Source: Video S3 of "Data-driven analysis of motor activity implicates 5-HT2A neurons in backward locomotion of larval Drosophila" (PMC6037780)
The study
The authors image fictive motor activity in the isolated central nervous system of third-instar Drosophila larvae, sort it into motor patterns with a pre-trained neural network and clustering, and look for neurons whose activity relates to particular patterns.

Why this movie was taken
GCaMP6f (brighter when calcium rises) is expressed by 5-HT2A-GAL4 in a small set of neurons, including interneurons named Seta and Leta, and by RRa-GAL4 in aCC and RP2 motoneurons as a motor reference. Spinning-disc imaging, dorsal side up, 420 ms per volume, played at 12.6x; clock in seconds; scale bar 100 µm. (a) Raw fluorescence. (b) Voxel-wise smoothed version; its colour scale is not stated. (c) Plots spanning -21 to +21 s: top, normalised motoneuron signal, segments T2 to A7 (white high); middle, ΔF/F of Seta (red) and Leta (green), counting only rises above the recent baseline; bottom, assigned label: AT anterior burst (purple), BW backward wave (red), FW forward wave (blue), PT posterior burst (green), QS quiescence (grey), UL unlabelled (white).

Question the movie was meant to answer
How does the activity of Seta and Leta relate in time to the different motor patterns?

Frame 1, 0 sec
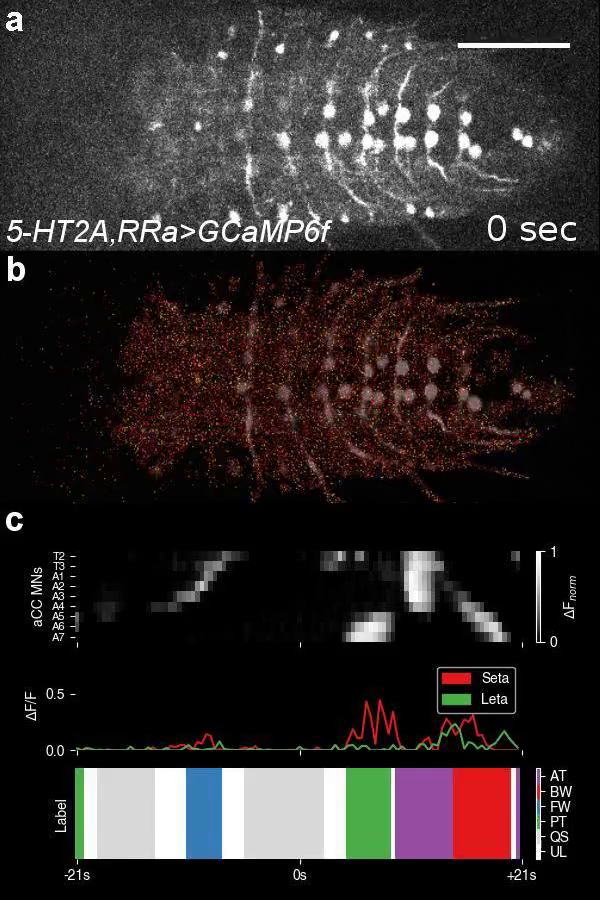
The larval ventral nerve cord can generate locomotor rhythms without muscles or sensory feedback, so this isolated CNS is producing fictive behaviour. In each segment, interneurons excite and inhibit motoneurons, and coupling between segments passes activity along the cord: tail to head for forward crawling, head to tail for backward. aCC and RP2, which in the intact larva drive dorsal body-wall muscles, report here which segments would contract. The paired, segmentally repeated somata near the midline and the processes running out to the nerves are probably largely these motoneurons. Seta and Leta cannot be identified by eye here. The experiment asks whether each is recruited by a particular pattern or by motor activity in general.

At 0 s the cord is quiescent. Motoneuron signal is near zero from T2 to A7, Seta and Leta sit at baseline, and the smoothed view shows only scattered speckle. The bright somata therefore reflect resting GCaMP6f level rather than firing. The network is pausing, not silent: the surrounding traces show a forward wave ending several seconds earlier, accompanied by a small Seta rise and almost none in Leta. They also show a posterior burst, an anterior burst and a backward wave still to come.

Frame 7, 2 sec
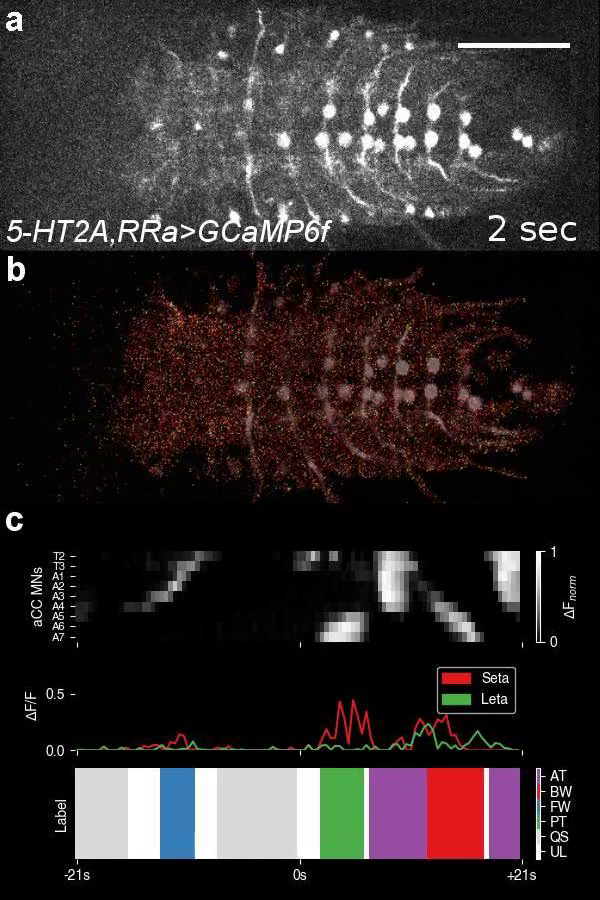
The cord is leaving quiescence, and the first motoneurons to stir are thoracic. At 2 s, weak aCC signal is beginning in T2 and T3 while A1 to A7 stay near zero, and the quiescent label has just given way to unlabelled. In the images this amounts to a faint brightening of a lateral process in the anterior cord, on one side; the abdominal somata keep their resting brightness. Thoracic circuits can evidently become active without recruiting the abdomen, perhaps because local excitation is still too weak to engage the next segments. The classifier probably leaves it unlabelled because it is too weak or confined to match a trained pattern.

Seta and Leta are still essentially at baseline, so this weak thoracic activity alone does not come with a clear response in either. The traces put the next event, a posterior burst, about 2 s ahead, and Seta's large rise begins around its onset.

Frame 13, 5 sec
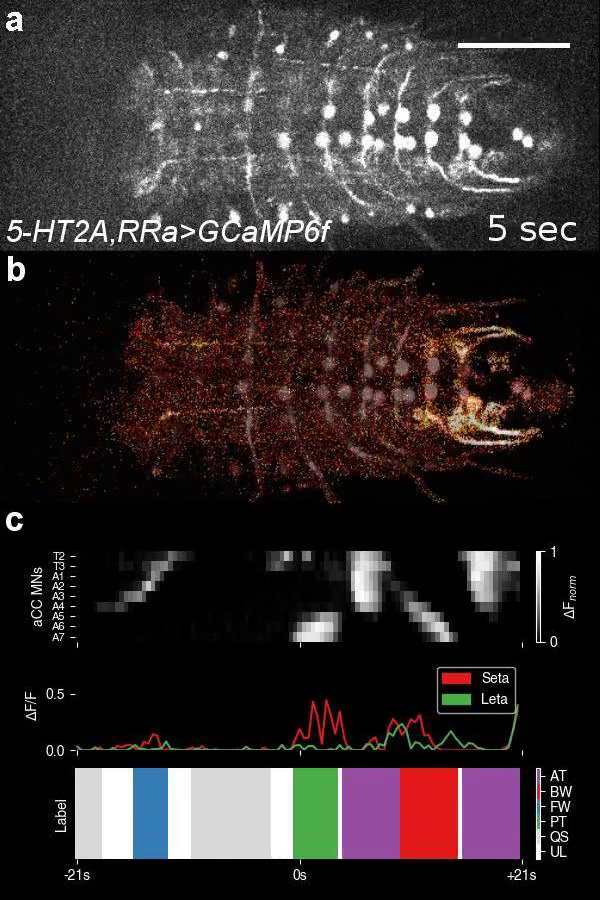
The cord has launched its posterior burst, and Seta has switched on with it. Thoracic activity first became bilateral, at about 3 s, but faded without travelling down the abdomen. Terminal abdominal motoneurons then fired: processes brightened on one side near 4 s and on the other within roughly half a second, and A6 and A7 are now strong, with A5 following. The mid-abdomen stays dark, so two separate regions were active in sequence rather than one wave crossing the cord; excitation has probably not yet recruited the segments in between.

From about 4 s, thin longitudinal processes also lit up, clearest as a pair through the thorax. Motoneuron axons leave through the nerves, so these are probably 5-HT2A interneuron axons. They are plausibly Seta's, because Seta begins rising as they brighten while Leta stays near baseline. Such axons could carry news of posterior activity forward, but this timing alone does not show that Seta drives the burst.

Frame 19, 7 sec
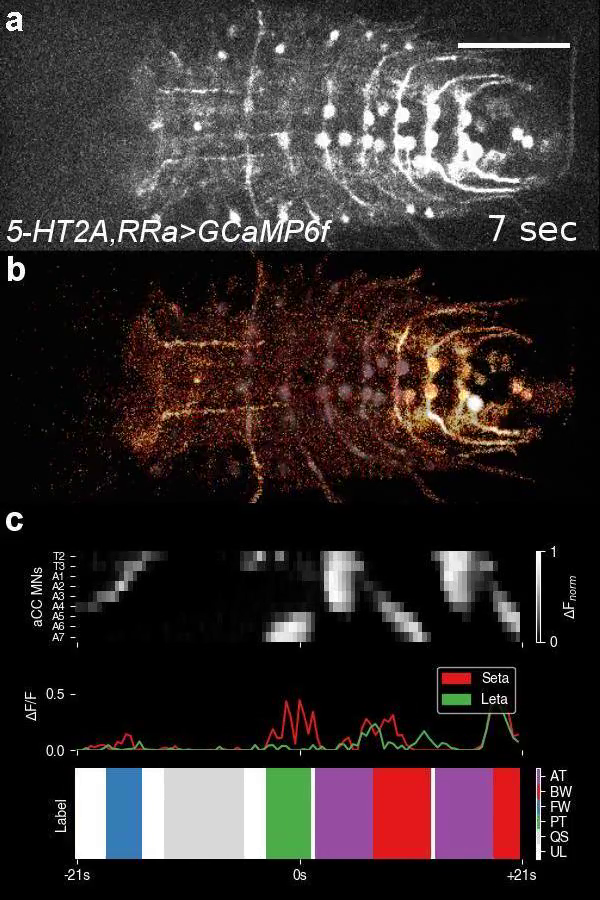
The posterior burst is creeping forward while Seta fires in pulses on top of it. Calcium has spread from the A6 and A7 motoneurons into A5, whose curved processes and some posterior somata have brightened, while the outermost terminal processes have begun to fade. The motoneuron map still stops at A5, so neighbouring segments are being recruited in sequence but the activity has not become a full forward wave. Perhaps the mid-abdomen is inhibited, or the drive is too weak.

The paired thoracic longitudinal processes dimmed, brightened together near 6 s, dimmed, and are bright again at 7 s. This matches Seta's two large peaks, just over a second apart, and strengthens the earlier guess that they are Seta axons. Left and right pulse together, suggesting shared input or coupling. Because posterior motoneuron calcium stays high between pulses, Seta is not simply copying motor output. Leta remains near baseline, so this burst engages the two interneurons differently.

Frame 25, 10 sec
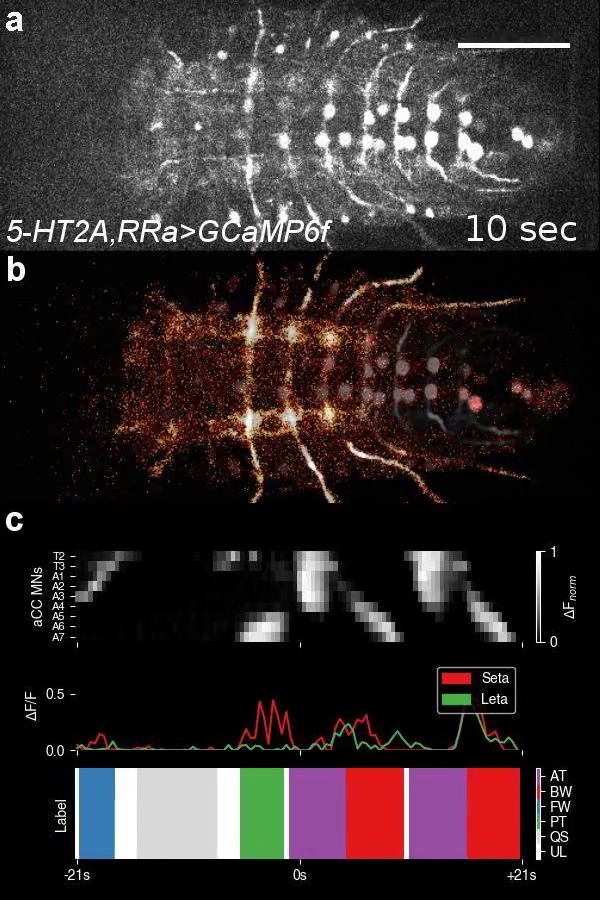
The cord has ended its posterior burst and, within about a second, launched an anterior burst. The terminal processes faded by about 9 s, while A6 and A7 somata stayed bright longer. Their lingering signal probably reflects slow calcium clearance rather than continued firing.

Anterior motoneuron processes began brightening near 9.5 s. By 10 s, paired patches of neuropil, probably motoneuron dendrites, are bright in several neighbouring anterior segments, as are the processes leaving the cord on both sides. Those somata have barely changed. This near-synchronous, bilateral onset contrasts with the posterior burst's slow creep, suggesting a shared drive to these segments. Because excitation never travelled through the mid-abdomen, this is not a completed forward wave; alternation through mutual inhibition is possible, but untested here.

Seta fired one more, smaller pulse near 9 s, keeping its spacing of about 1.3 s, then returned to baseline as the posterior burst ended. Neither Seta nor Leta responds at the anterior onset, so the start of strong anterior firing is not enough to recruit them.

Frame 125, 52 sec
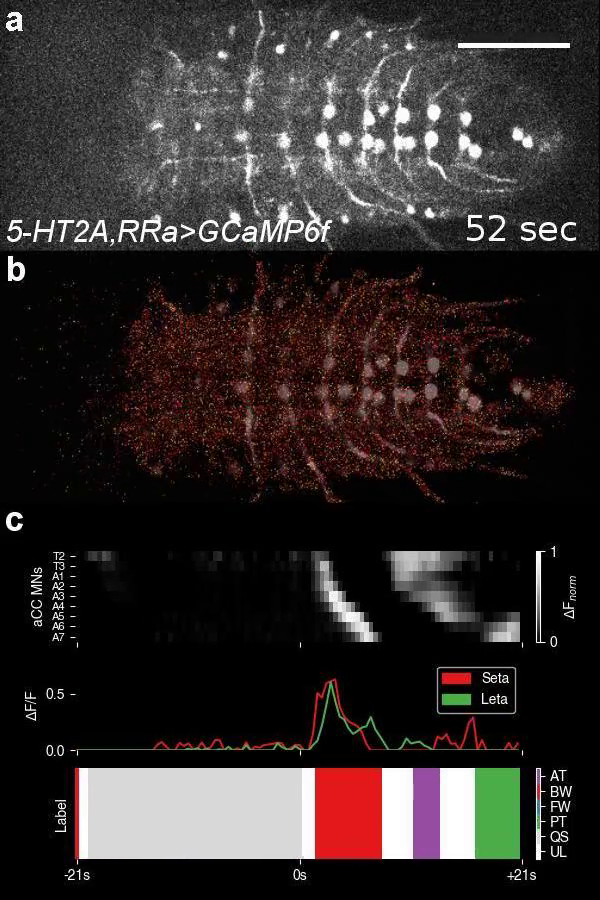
The cord has come through two episodes in which an anterior burst led into a backward wave, then paused for about 20 s. In each, T2 to A4 motoneurons fired nearly together and dimmed. Activity then re-emerged weakly around A1 to A3 and grew as it travelled to A7 over four to five seconds. The wave therefore looks less like the burst spilling from A4 into A5 than a second event launched in its wake, although the burst may have raised excitability for it.

Seta and Leta both rose as burst gave way to wave, most strongly in the second episode, near 26 s. Unlike Seta, Leta had ignored the posterior burst, so it looks more selective for backward activity. Leta also rose a second time as each wave reached the terminal segments, near 19 s and faintly near 30 s, after Seta had returned to baseline.

At 52 s motoneurons are back at resting fluorescence. Seta's small fluctuations during the pause accompany no motor output and may be noise. The quiescent label is just ending, and the traces put a backward wave one to two seconds ahead, with Seta rising slightly before Leta.

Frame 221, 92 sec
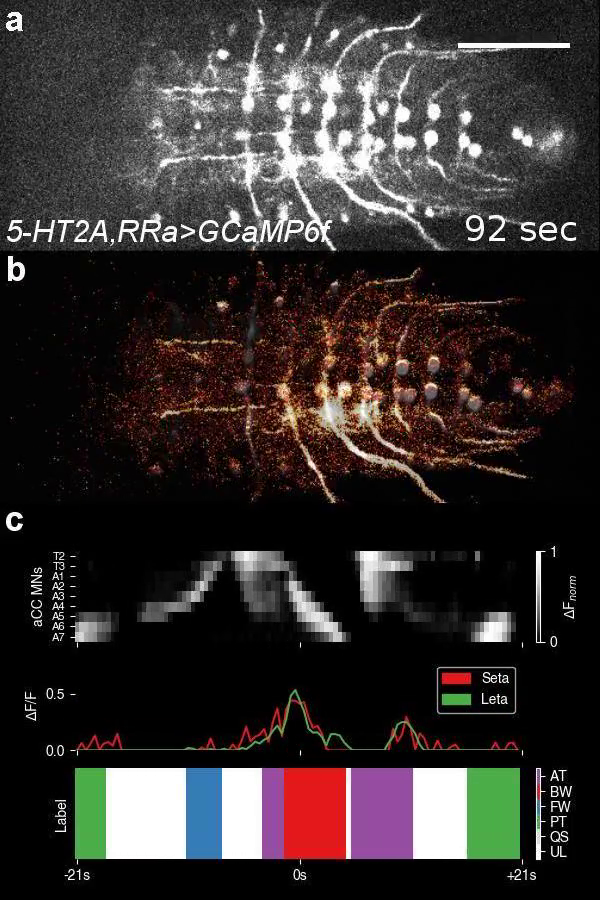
The cord has produced both wave directions since 52 s and is now launching another backward wave. The wave at about 53 s travelled from T2 to A7 without a preceding anterior burst, so such a burst is not required; Seta and Leta both rose strongly. A more diffuse tail-ward spread followed at 61–67 s, from T2–A2 to A5, soon mainly on one side. Leta rose only to about 0.1, and Seta briefly to 0.3 as it ended. Seta then gave only small pulses in the 69–74 s posterior burst.

About 2 s later, excitation lingered around A4–A5, then accelerated forward to T2 by about 84 s. Forward waves in other isolated cords normally start in A7–A8/9 (PMC4637366), so the terminal burst may be the detached first part of this one. Leta stayed near baseline and Seta barely fluctuated, arguing against recruitment by waves in general. From 87 s, thoracic and anterior abdominal motoneurons fired, first mainly on one side and by 91 s more on the other; such asymmetry is treated elsewhere as a fictive head sweep (PMC9018013).

At 92 s, anterior abdominal motoneurons fire as the wave starts and both interneurons peak, Seta having climbed earlier. The timing suits a role in backward initiation but does not prove causation.

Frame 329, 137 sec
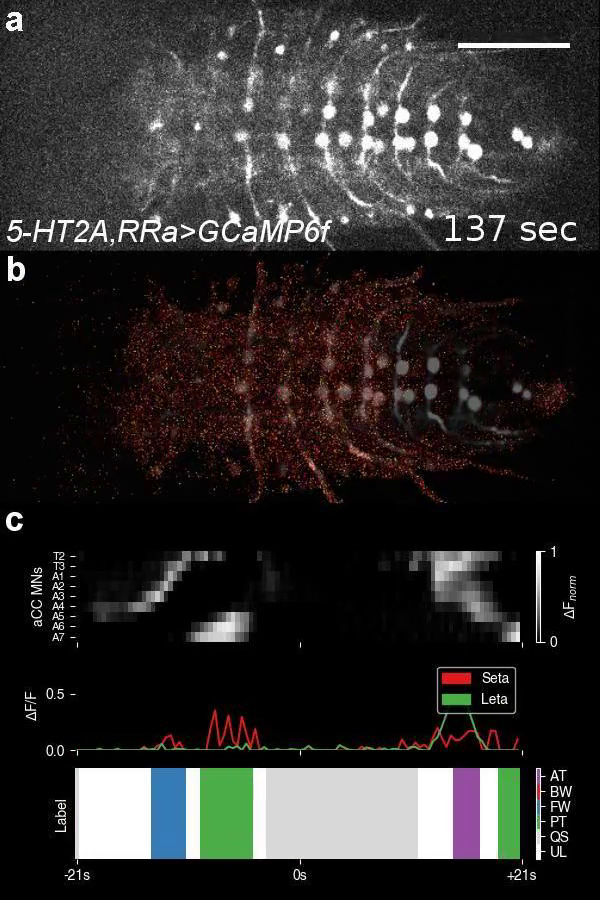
The cord has come to rest at 137 s after another forward wave and posterior burst. After the 92 s backward wave, an anterior burst brought modest Seta and Leta rises near 102 s, as it faded with only faint spread into A4–A5 and no backward-wave label, so neither neuron requires a complete wave. A strong posterior burst at 108–113 s then drew almost nothing from Seta, at most about 0.1, although the recent-baseline correction could hide some of it: the thoracic longitudinal processes still flickered.

From about 118 s, excitation climbed from A4–A5 to the thorax. As it arrived there, A7 and A6 fired again, spread to A5 and stalled. In other isolated cords a new wave often starts before the last has ended (PMC4637366), so this burst may be an aborted next wave. Seta pulsed roughly every 1.3 s during it, to nearly 0.4, with the thoracic longitudinal processes pulsing on both sides, while Leta stayed near baseline. Seta's link to posterior bursts therefore recurs but varies greatly in strength; its forward-wave rise, near 0.1, is smaller still.

Posterior somata outlasted their processes, consistent with slow calcium clearance. Faint anterior activity near 135 s then faded without recruiting a wave, leaving motoneurons and both interneurons near baseline.

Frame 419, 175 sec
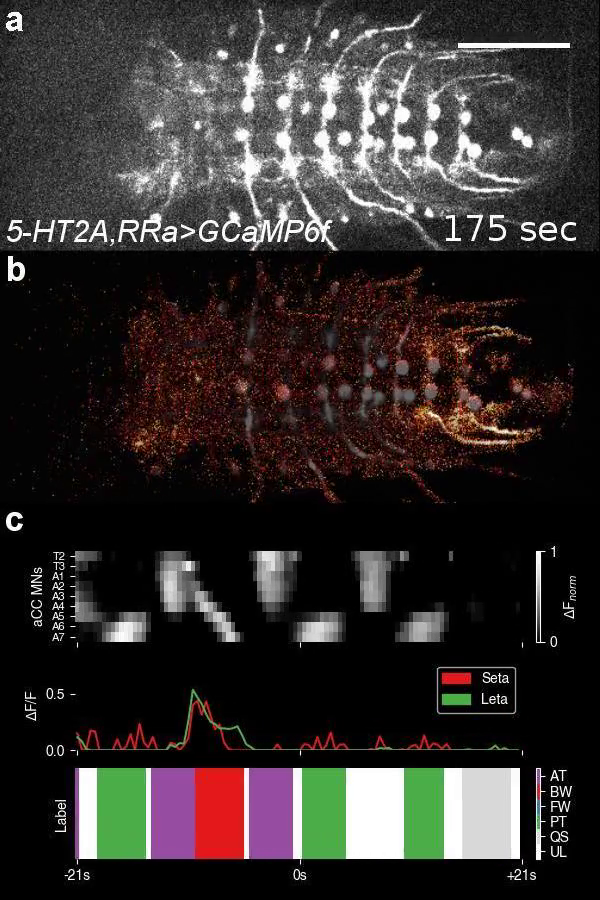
The cord has left its pause for near-continuous activity, and is now starting a posterior burst, with terminal processes brightening on both sides as an anterior burst fades. Around 150–157 s, anterior activity spread diffusely tail-ward into the posterior segments. Leta rose to about 0.5 and Seta only to 0.2, although the classifier split this spread into anterior and posterior bursts. Leta can therefore follow head-to-tail spread not labelled a backward wave, but not reliably: a similar spread at 61–67 s drew only 0.1, perhaps hidden by a baseline still raised after a wave. A process near the midline brightened with Leta while the paired thoracic ones changed less, making it a candidate Leta axon.

After another anterior burst, a clear backward wave followed at 165–169 s, with both interneurons peaking as it left the anterior segments. The paired thoracic longitudinal processes stayed lit after local motoneurons had gone dark, then dimmed as the wave ended, strengthening their assignment to interneurons.

The strong bilateral anterior burst at 171–174 s stalled near A4 and drew almost nothing from either interneuron, so anterior firing alone is insufficient. Inhibition or refractoriness after the wave is possible, and the recent-baseline correction could hide a small rise. Seta pulsed during the 156–160 s posterior burst, to about 0.2.

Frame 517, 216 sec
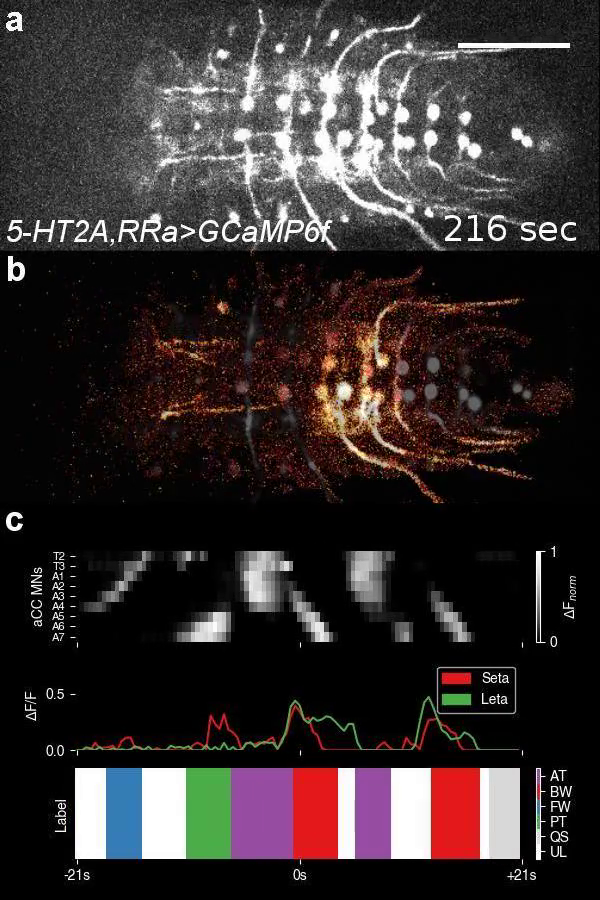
The cord has spent much of this interval alternating between posterior and anterior bursts, broken by a pause near 190–195 s and a forward wave, and is now sending a backward wave through the mid-abdomen. After the forward wave reached T2 near 201 s, a posterior burst crept from A7 to A5, stalled, and gave way within about a second to a bilateral anterior burst. By 215 s the anterior abdominal segments had dimmed, but T2 fired again before activity re-emerged at A2 and A3–A4 processes and somata lit up at 216 s. The wave is therefore probably a separate event, perhaps seeded by that thoracic firing, rather than spillover from the burst at A4.

Seta and Leta both peak now, having stayed low through most of the burst. The anterior burst at 181–184 s led to no backward wave and drew at most a small Seta blip, although some 12 s had passed since the previous wave. Lasting refractoriness is therefore a weaker explanation for the earlier failure; recruitment fits wave initiation better.

During the posterior burst near 208 s, Seta pulsed without Leta while the thoracic longitudinal processes lit, further supporting Seta axons there. The 185–189 s burst drew much less, about 0.1.

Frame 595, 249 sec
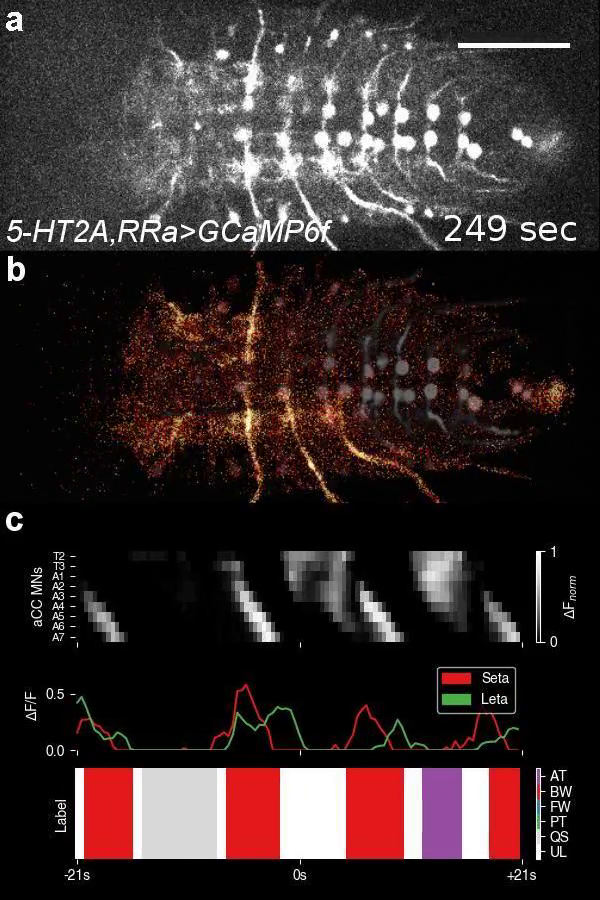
The cord has favoured backward output, completing the 216 s wave and two more, and is now stirring anteriorly again. An anterior burst at about 221–225 s drew almost nothing from Seta, and Leta fell to baseline. Faint A4–A5 activity and a brief A6–A7 discharge followed, then both neurons rose with a backward wave near 229 s, Leta peaking first. That wave appeared from about A2–A3 with T2–A1 almost silent; other cords can still make backward waves after the thorax and A1 are removed (PMC4637366). After 7 s of quiescence, another wave began near 242 s with no anterior burst beforehand and swept from thorax to A7 in about 5 s. This time Seta led and peaked near 0.6, so their order is not fixed.

Leta rose again as that wave reached the end, outlasting Seta as it had after the 216 s wave. The paired thoracic longitudinal processes faded as this late peak arrived and were nearly gone by 248 s, whereas the process near the midline stayed bright, further favouring it as Leta's axon.

At 249 s, T2–A2 motoneurons are active, having started on both sides and now more strongly on one, possibly another fictive head sweep. Seta is silent and Leta is falling, so neither tracks this onset.

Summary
The isolated nerve cord moves between fictive motor programmes without sensory feedback: excitation either passes between neighbouring segments as a wave or stays in one region as a burst. aCC and RP2 calcium shows which segments would contract. After quiescence at 0 s, a posterior burst at 4–8 s gave way to two anterior bursts, each followed by a backward wave (to about 30 s). After a pause of about 20 s, further backward waves began near 53, 91, 165, 216, 229 and 242 s. Forward waves, visible from A4–A5 onward, reached the thorax near 84, 125 and 201 s. Diffuse tail-ward spreads occurred at 61–67 and 150–157 s. Posterior bursts reached about A5 and anterior bursts about A4, often alternating, most clearly at 171–189 s. Anterior bursts were neither necessary nor sufficient for a backward wave; where one preceded a wave, activity dimmed and re-emerged around A1–A3. Seta and Leta were recruited together in backward waves, whereas posterior bursts drew mainly Seta, variably. At 249 s the anterior cord was active asymmetrically.

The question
The movie answers this partly: the timing is clear, the causal role is not. Both neurons rose with all eight labelled backward waves (Seta about 0.3–0.6, Leta 0.2–0.6), usually around the start or as activity left the anterior segments (traces at 52, 175 and 249 s). Leta stayed near baseline in the eight posterior bursts and three forward waves. Seta pulsed in posterior bursts, from 0.45 near 7 s to under 0.1 at 108–113 s, and rose to about 0.1 in forward waves. Anterior bursts alone often drew almost nothing (171–174, 181–184 and 222–225 s). Exceptions were modest rises near 102 s and Leta's rise to 0.5 near 153 s, although the similar spread at 61–67 s drew little. This is one preparation, and recent-baseline correction may hide sustained activity.

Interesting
Seta pulses roughly every 1.3 s in several posterior bursts while motoneuron calcium stays high, and the paired thoracic processes pulse with it on both sides. It may receive rhythmic input that motoneurons do not follow, or that slow calcium clearance hides. I am confident of the pulses but not their rate, at only three samples per cycle. Voltage imaging or patch recording of Seta and aCC would test this.

Leta often rises again or lingers late in a backward wave, after Seta has fallen (19, 59, 219 and 247 s). It could signal wave completion or the arrival of posterior excitation. A process near the midline brightens with Leta and stays lit at 247–248 s as the paired thoracic ones fade, which argues against Seta's fluorescence leaking into the trace. I am moderately sure. Single-cell labelling, then brief optogenetic silencing timed to the late rise, would test its role.

Bursts repeatedly stall near A4–A5, although waves cross this region, and forward waves emerge there after terminal segments have gone quiet. This suggests state-dependent gating, perhaps by inhibition. The stalling is clear, the mechanism a guess. Imaging premotor inhibitory neurons there and silencing them should show whether stalled bursts become waves.

